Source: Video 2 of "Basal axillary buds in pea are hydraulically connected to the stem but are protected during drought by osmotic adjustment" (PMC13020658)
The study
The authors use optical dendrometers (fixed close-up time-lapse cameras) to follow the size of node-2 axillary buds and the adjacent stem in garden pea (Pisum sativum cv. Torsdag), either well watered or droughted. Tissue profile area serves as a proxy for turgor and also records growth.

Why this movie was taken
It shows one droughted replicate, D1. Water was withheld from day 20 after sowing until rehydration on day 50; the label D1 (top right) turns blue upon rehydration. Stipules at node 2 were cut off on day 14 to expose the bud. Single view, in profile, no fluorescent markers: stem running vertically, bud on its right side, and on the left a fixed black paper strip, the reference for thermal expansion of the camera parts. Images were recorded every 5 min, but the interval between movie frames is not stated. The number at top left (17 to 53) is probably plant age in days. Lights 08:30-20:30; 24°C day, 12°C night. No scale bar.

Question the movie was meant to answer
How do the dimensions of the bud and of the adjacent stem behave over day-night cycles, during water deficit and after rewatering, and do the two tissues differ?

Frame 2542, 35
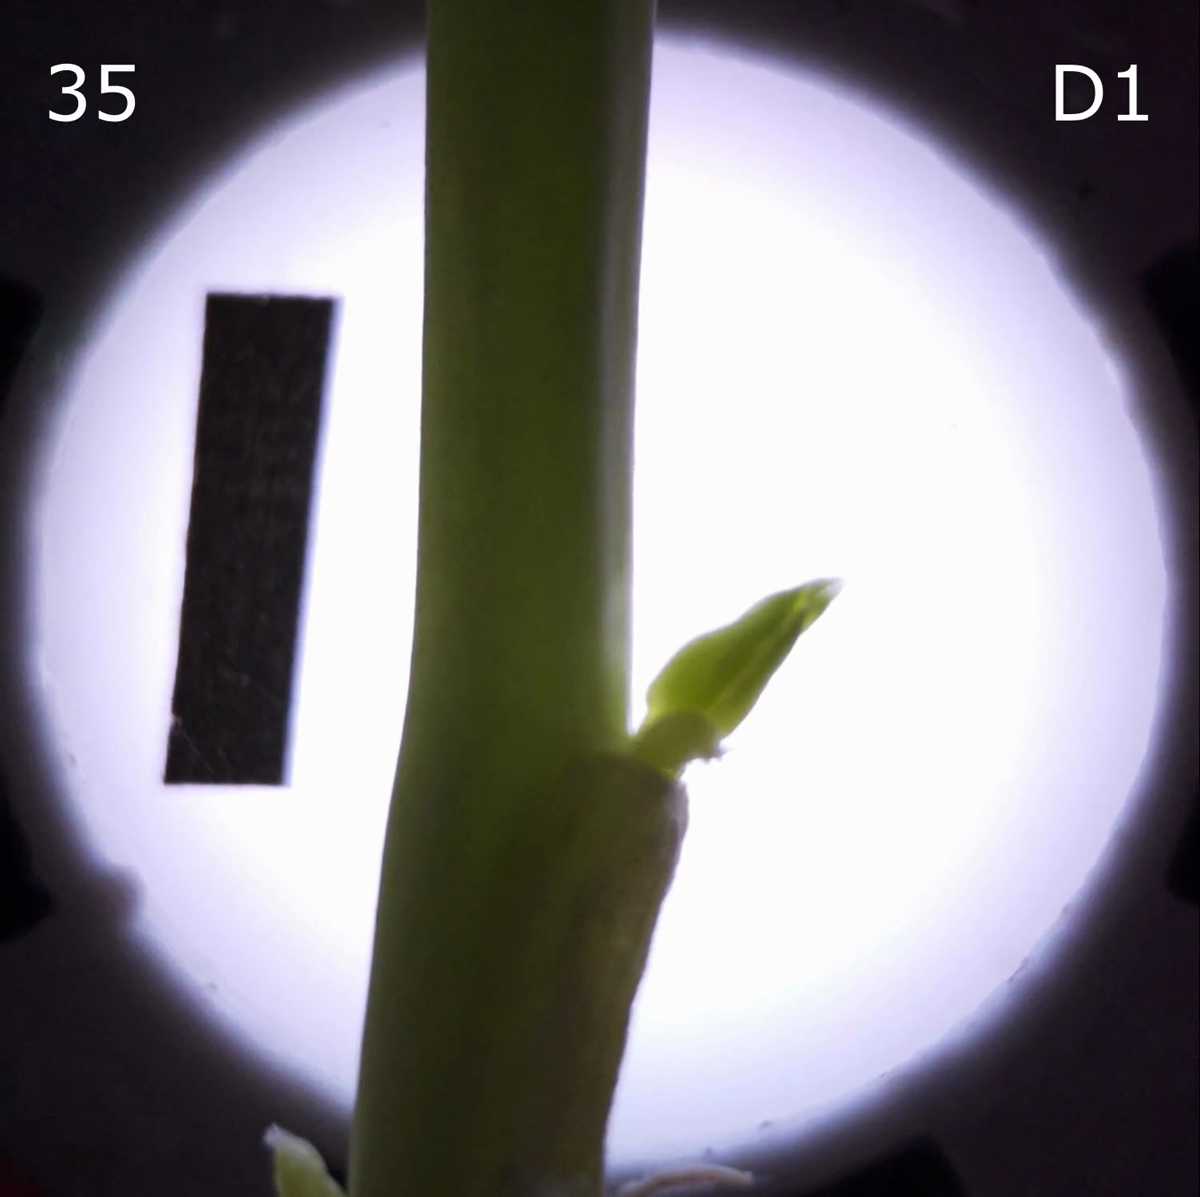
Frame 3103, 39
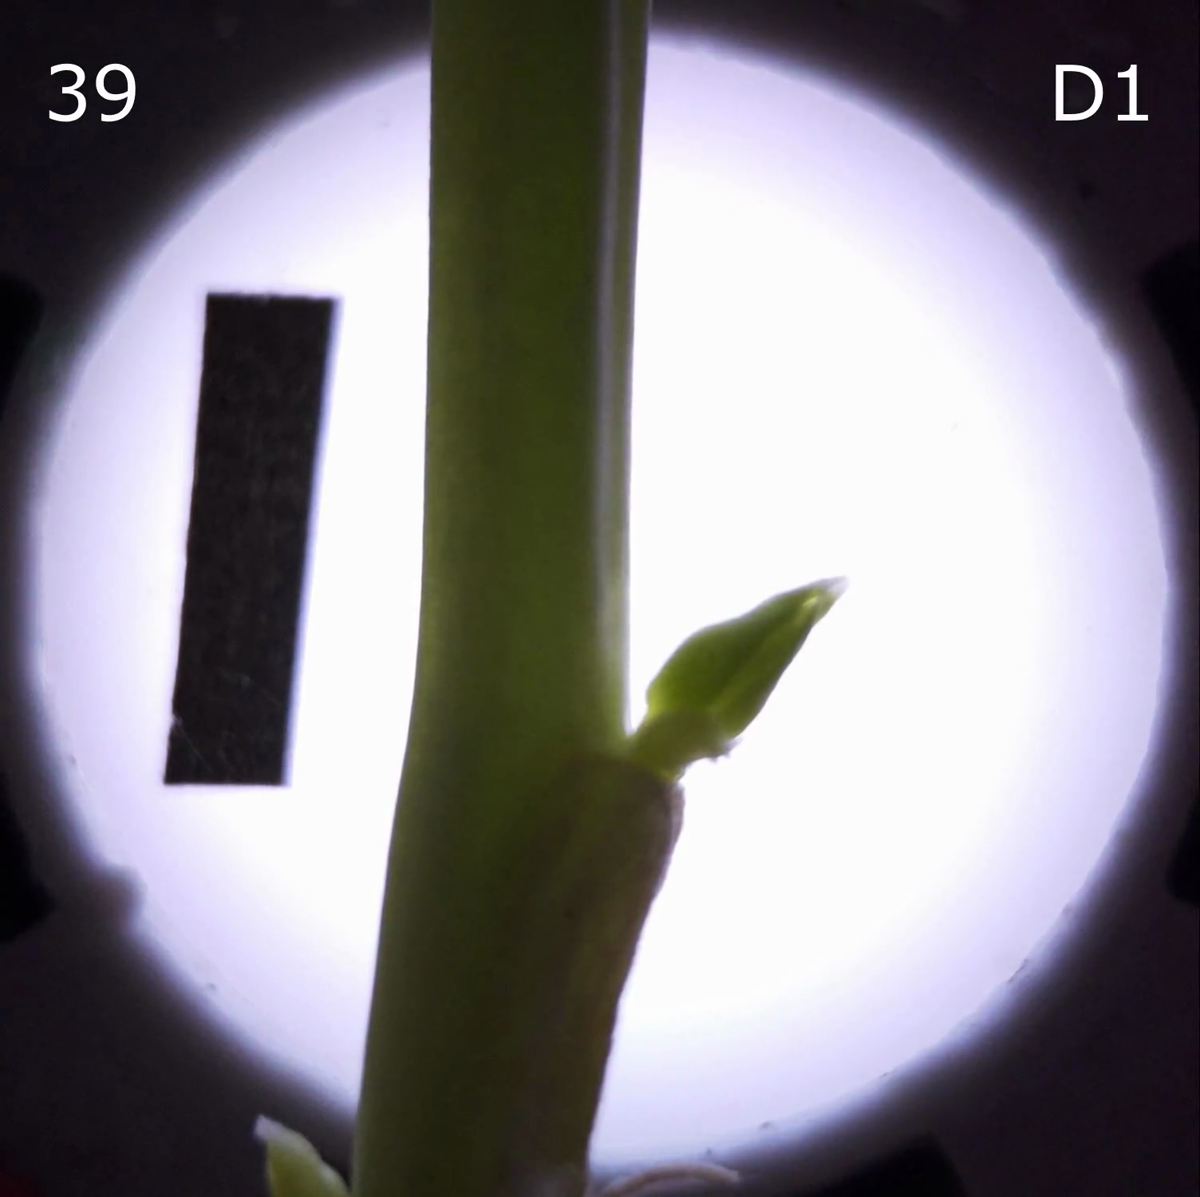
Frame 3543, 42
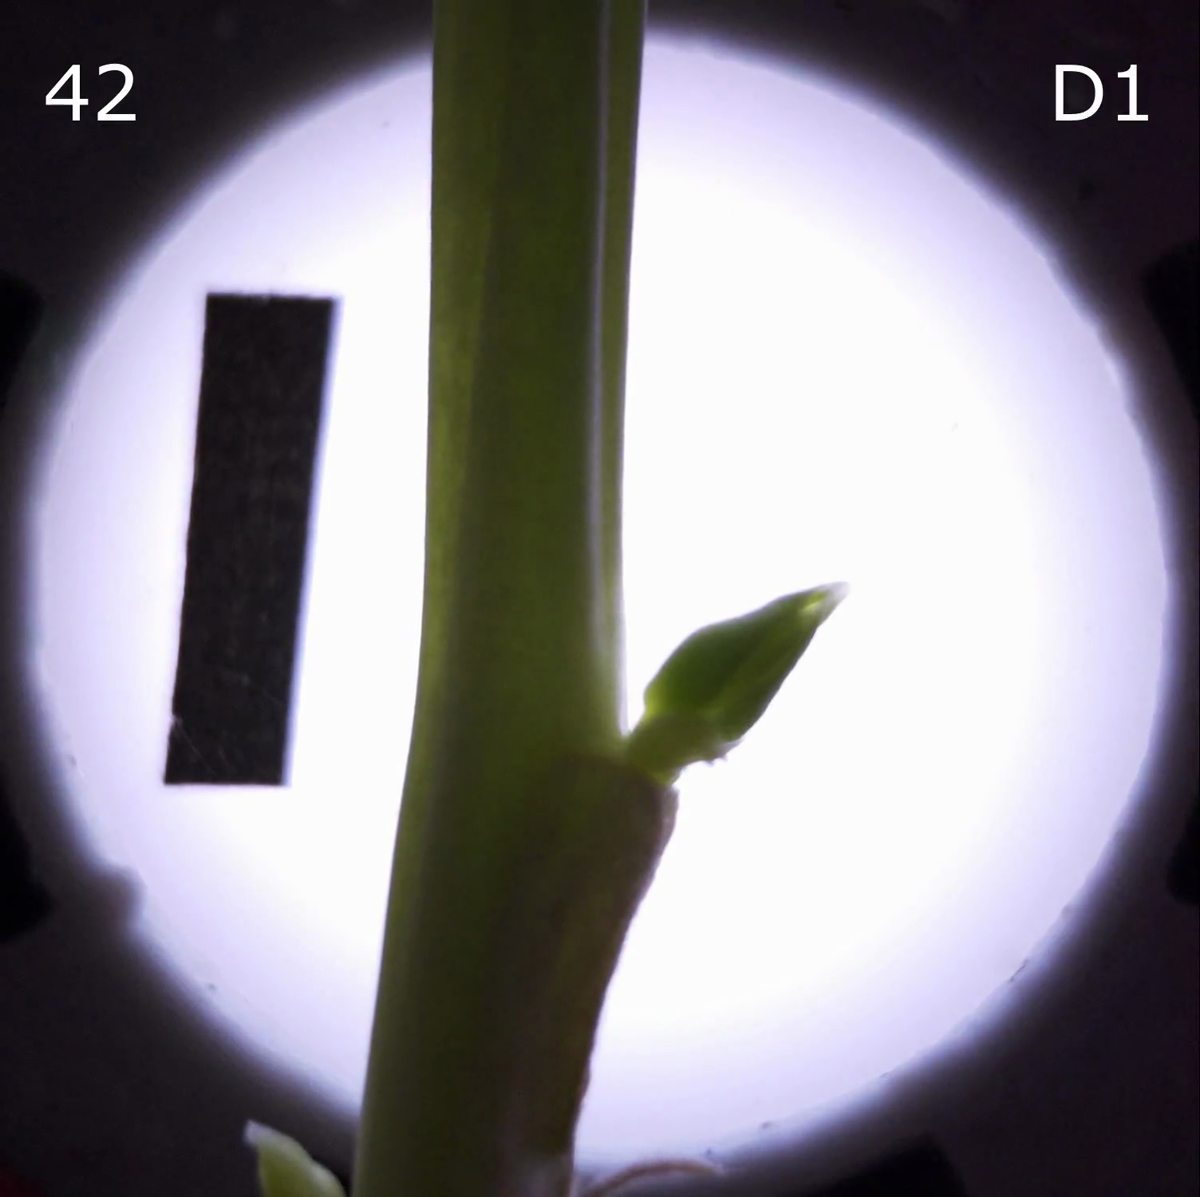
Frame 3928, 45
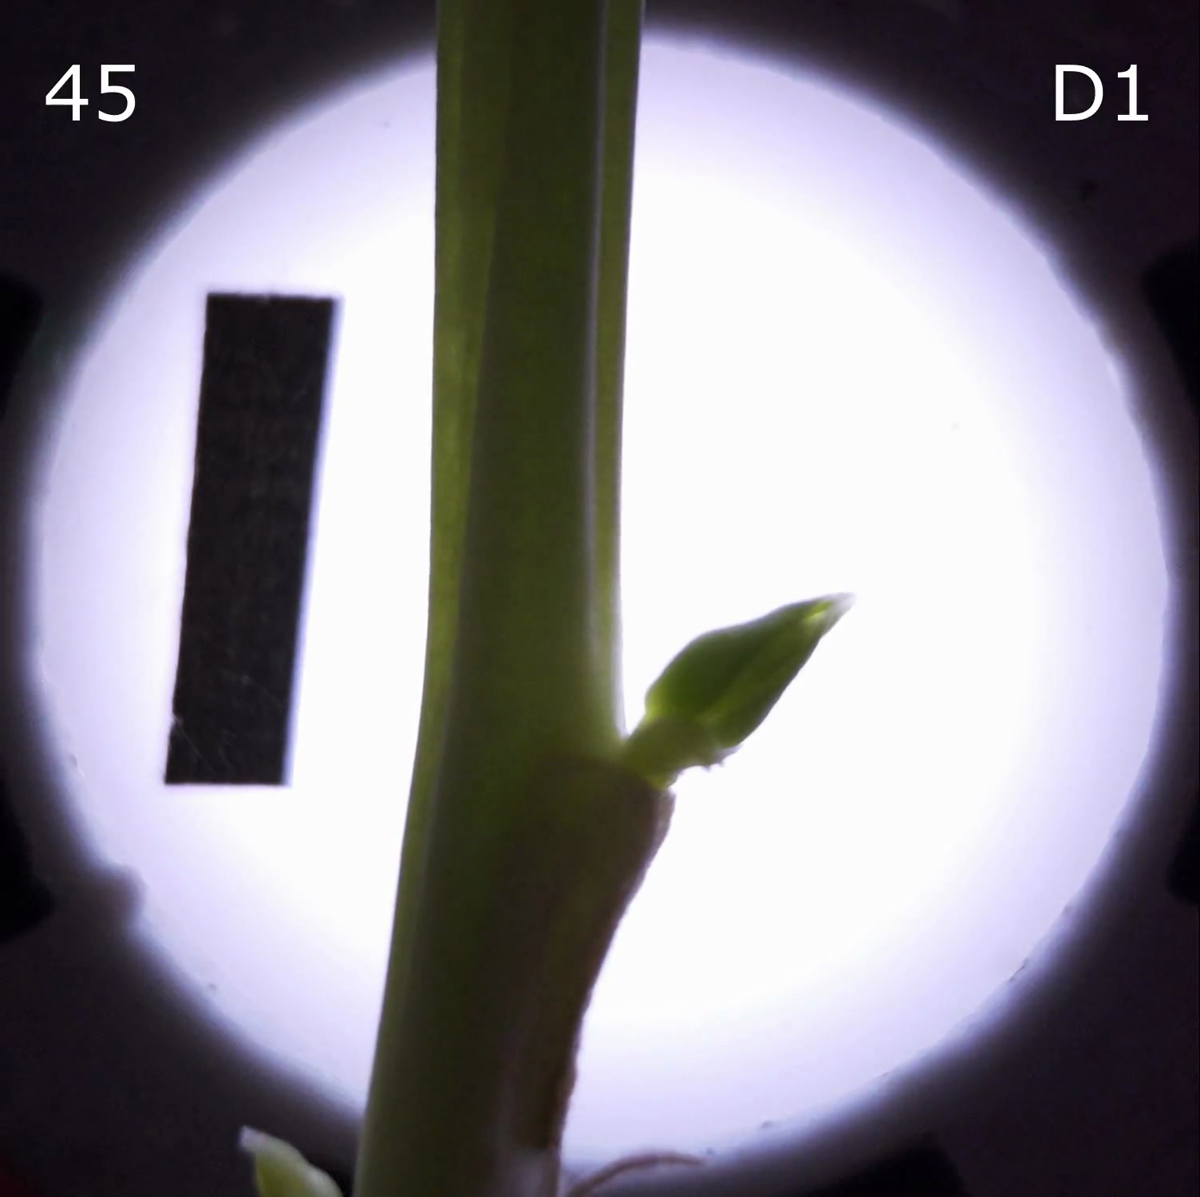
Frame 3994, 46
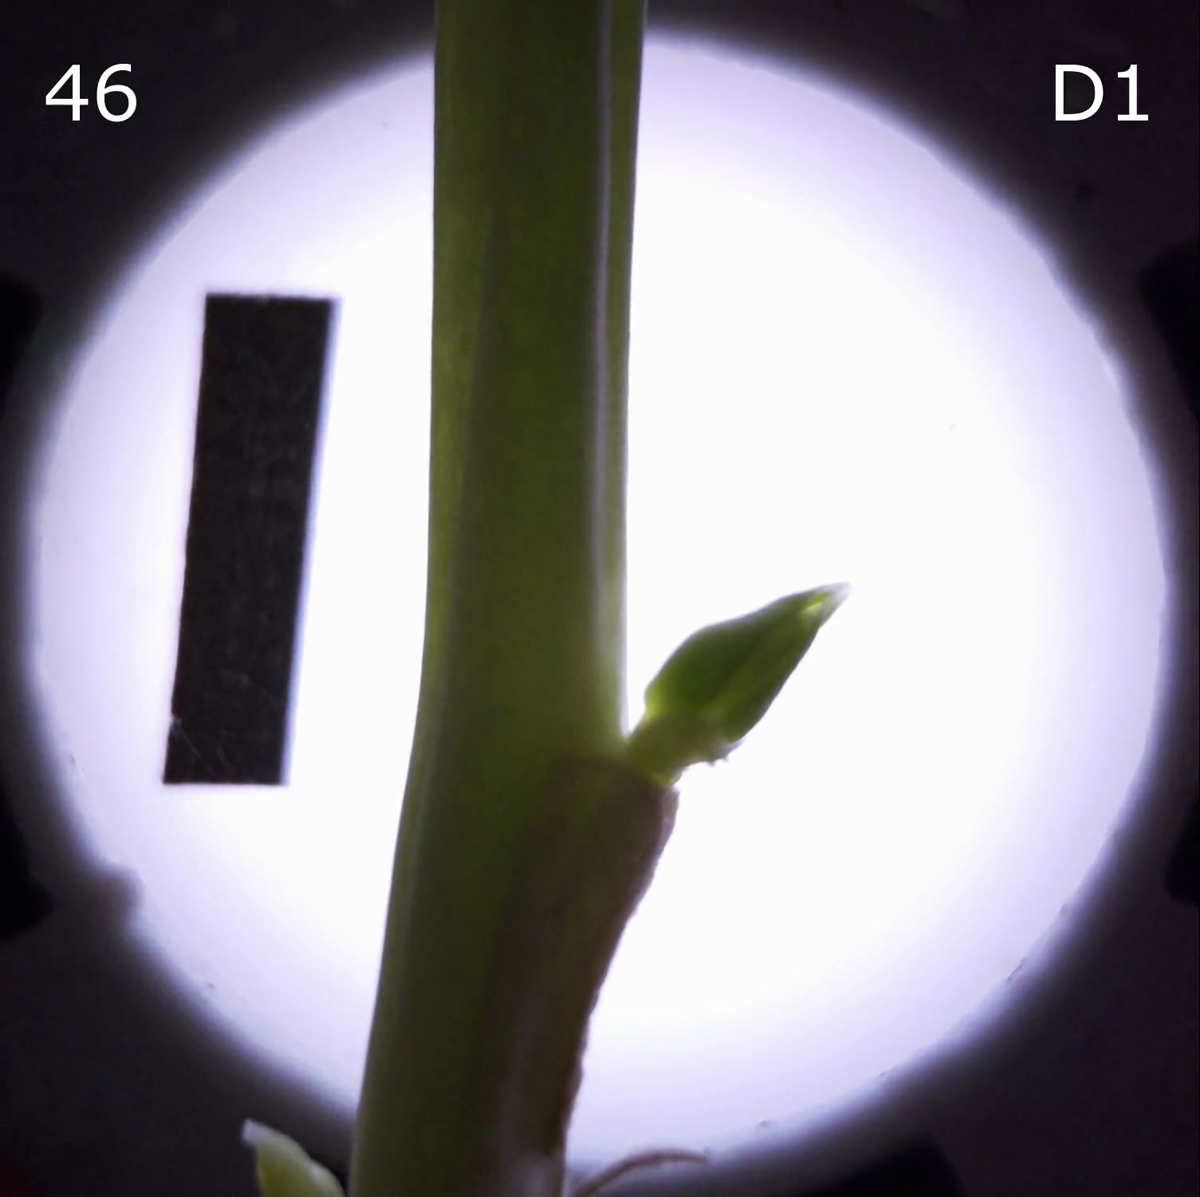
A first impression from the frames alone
The bud broadens irreversibly while the adjacent stem is losing water day after day. Frames: between about days 36 and 42 the stem shrinks by day and refills less and less, yet the bud's profile area rises by about 17%, mainly through width, and the gain is kept. Known: wall expansion is normally very sensitive to water deficit, so a slow-growing bud would be expected to stop before the stem visibly shrinks. Length growth had already stopped, so the drought seems to change the direction of growth from elongation to lateral filling. Inference: solute accumulation, low transpiration of wrapped leaves, phloem-fed water or a high-resistance xylem link could keep bud turgor above yield. Flattening or rotation of the bud toward the camera could also contribute.

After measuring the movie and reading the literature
Drought-stressed pea buds grow while the stem shrinks
In five of five filmed droughted pea plants the small side bud grew, and kept nearly all of its new size until rewatering, while the stem beside it was losing water; the authors already plot this and explain it by solute build-up in the bud, and only the 'wider but not longer' shape is peculiar to this one plant.

What cannot be tested comes first: there is one camera view and no turgor, solute or dry-mass measurement on the filmed plants. The movies show growth, not its cause.

The observation holds. Between movie days 35 and 42 the profile area of D1's bud rises 16.6% and its width 15.6%, while length changes by 0.6% and the stem narrows by 6.3%. Three edge thresholds agree, and strip and background are steady. Over the next week the bud loses 2.0% of its area while the stem loses another 10.1%, so reversible swelling is an unlikely account.

Bud growth during stem shrinkage occurs in 5 of 5 droughted plants: D2-D5 gain 26-49% in area over the same days. In the one well-watered movie opened, W2, bud and stem grow together.

The proposed change of growth direction fails as a drought effect. Width without length occurs in 1 of 5. D1's length does stop at the day its stem peaks, about day 33, and width gains exceed length gains in 4 of 5 plants. Yet the other four buds lengthen by 9-21%, D2 more in length than in width, and well-watered W2 also widened faster than it lengthened over days 26-30.

Rotation toward the camera could supply part of D1's widening. As the whole cause it is unlikely: the bud's green transmission falls 31% while stem and strip stay level, as thicker or greener tissue would give. W2 darkens too, and in D1 and D5 darkening began by day 29, before the stems shrank, so darkening follows growth and is not a drought marker.

The source paper already reports the main finding. Its text and Fig. 2a give bud bursts during stem contraction for D1-D5. Psychrometry on cohort plants shows bud osmotic potential falling well below xylem water potential, and the bud lags the stem by under a minute, though only at ages 17-24. I infer that a bud which enlarges while its osmotic potential falls is gaining solute. Growth supported by solute deposition at low water potential is known in maize nodal roots.

The trigger of the clustered bursts is open. Night growth is suggested in D1, but D3 and D4 gained 6.7% and 9.0% in the inferred light phase of day 37, so I do not claim it.

Verdict: real and repeated, already in the source paper; the direction switch is a one-plant feature.

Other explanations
1) Out-of-plane rotation or flattening toward the camera (about 10% as main cause; could supply part of D1's width). For: one view, and D1 alone changes only in width. Against: the bud darkens instead of becoming more transparent, its in-plane angle is steady to day 42, and D2-D5 also lengthen. The deciding test, a second view, cannot be run.
2) Segmentation, exposure or thermal artefact (under 3%): three thresholds agree; strip and background are flat.
3) High-resistance xylem link isolating the bud (about 10%): the paper's short lag argues against it, but only for ages 17-24.
4) Drought turns growth from elongation to lateral filling (about 7% as a general effect). For: in D1 length stops at the stem's peak (day 33), and width gains more than length in 4 of 5 plants (D1, D3, D4, D5). Against: 4 of 5 lengthen by 9-21%; D2 gains more length (21%) than width (15%); well-watered W2 also gained more width (+42%) than length (+24%) over days 26-30, so width-heavy growth is not specific to drought.
5) Trigger by weakened apical control and extra sugar or phloem water (perhaps 40%, compatible with osmotic adjustment): untested here; the authors favour osmolytes other than sugars.

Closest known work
PMC13020658 (opened): the same movies, contrast and mechanism. What it lacks is length versus width and the fall in bud light transmission. PMC12183189 (opened, passages): maize nodal roots keep growing under water deficit by increased net solute deposition; same principle, different organ. PMC11671803 (opened, searched for drought terms): only reference-list hits. PMC3842905 and PMC10231355 (search results only, not opened): carbohydrate under moderate water deficit, and sugars in bud release; leads for the trigger.

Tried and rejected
A segmentation that found the axil afresh in each frame was unstable and was replaced by a tracked base. Two long jobs did not finish or were lost; sampling was then every 18th frame for D1 and every 36th for the others. The light/dark sums for D2-D5 had missing bins, so night growth is not claimed. My earlier statement that D1's length stopped before its stem began to shrink was wrong: both turn at about day 33. W2 shape after about day 30 is not used because the bud nears the frame edge. Searches found no paper on a drought-induced width switch in buds.

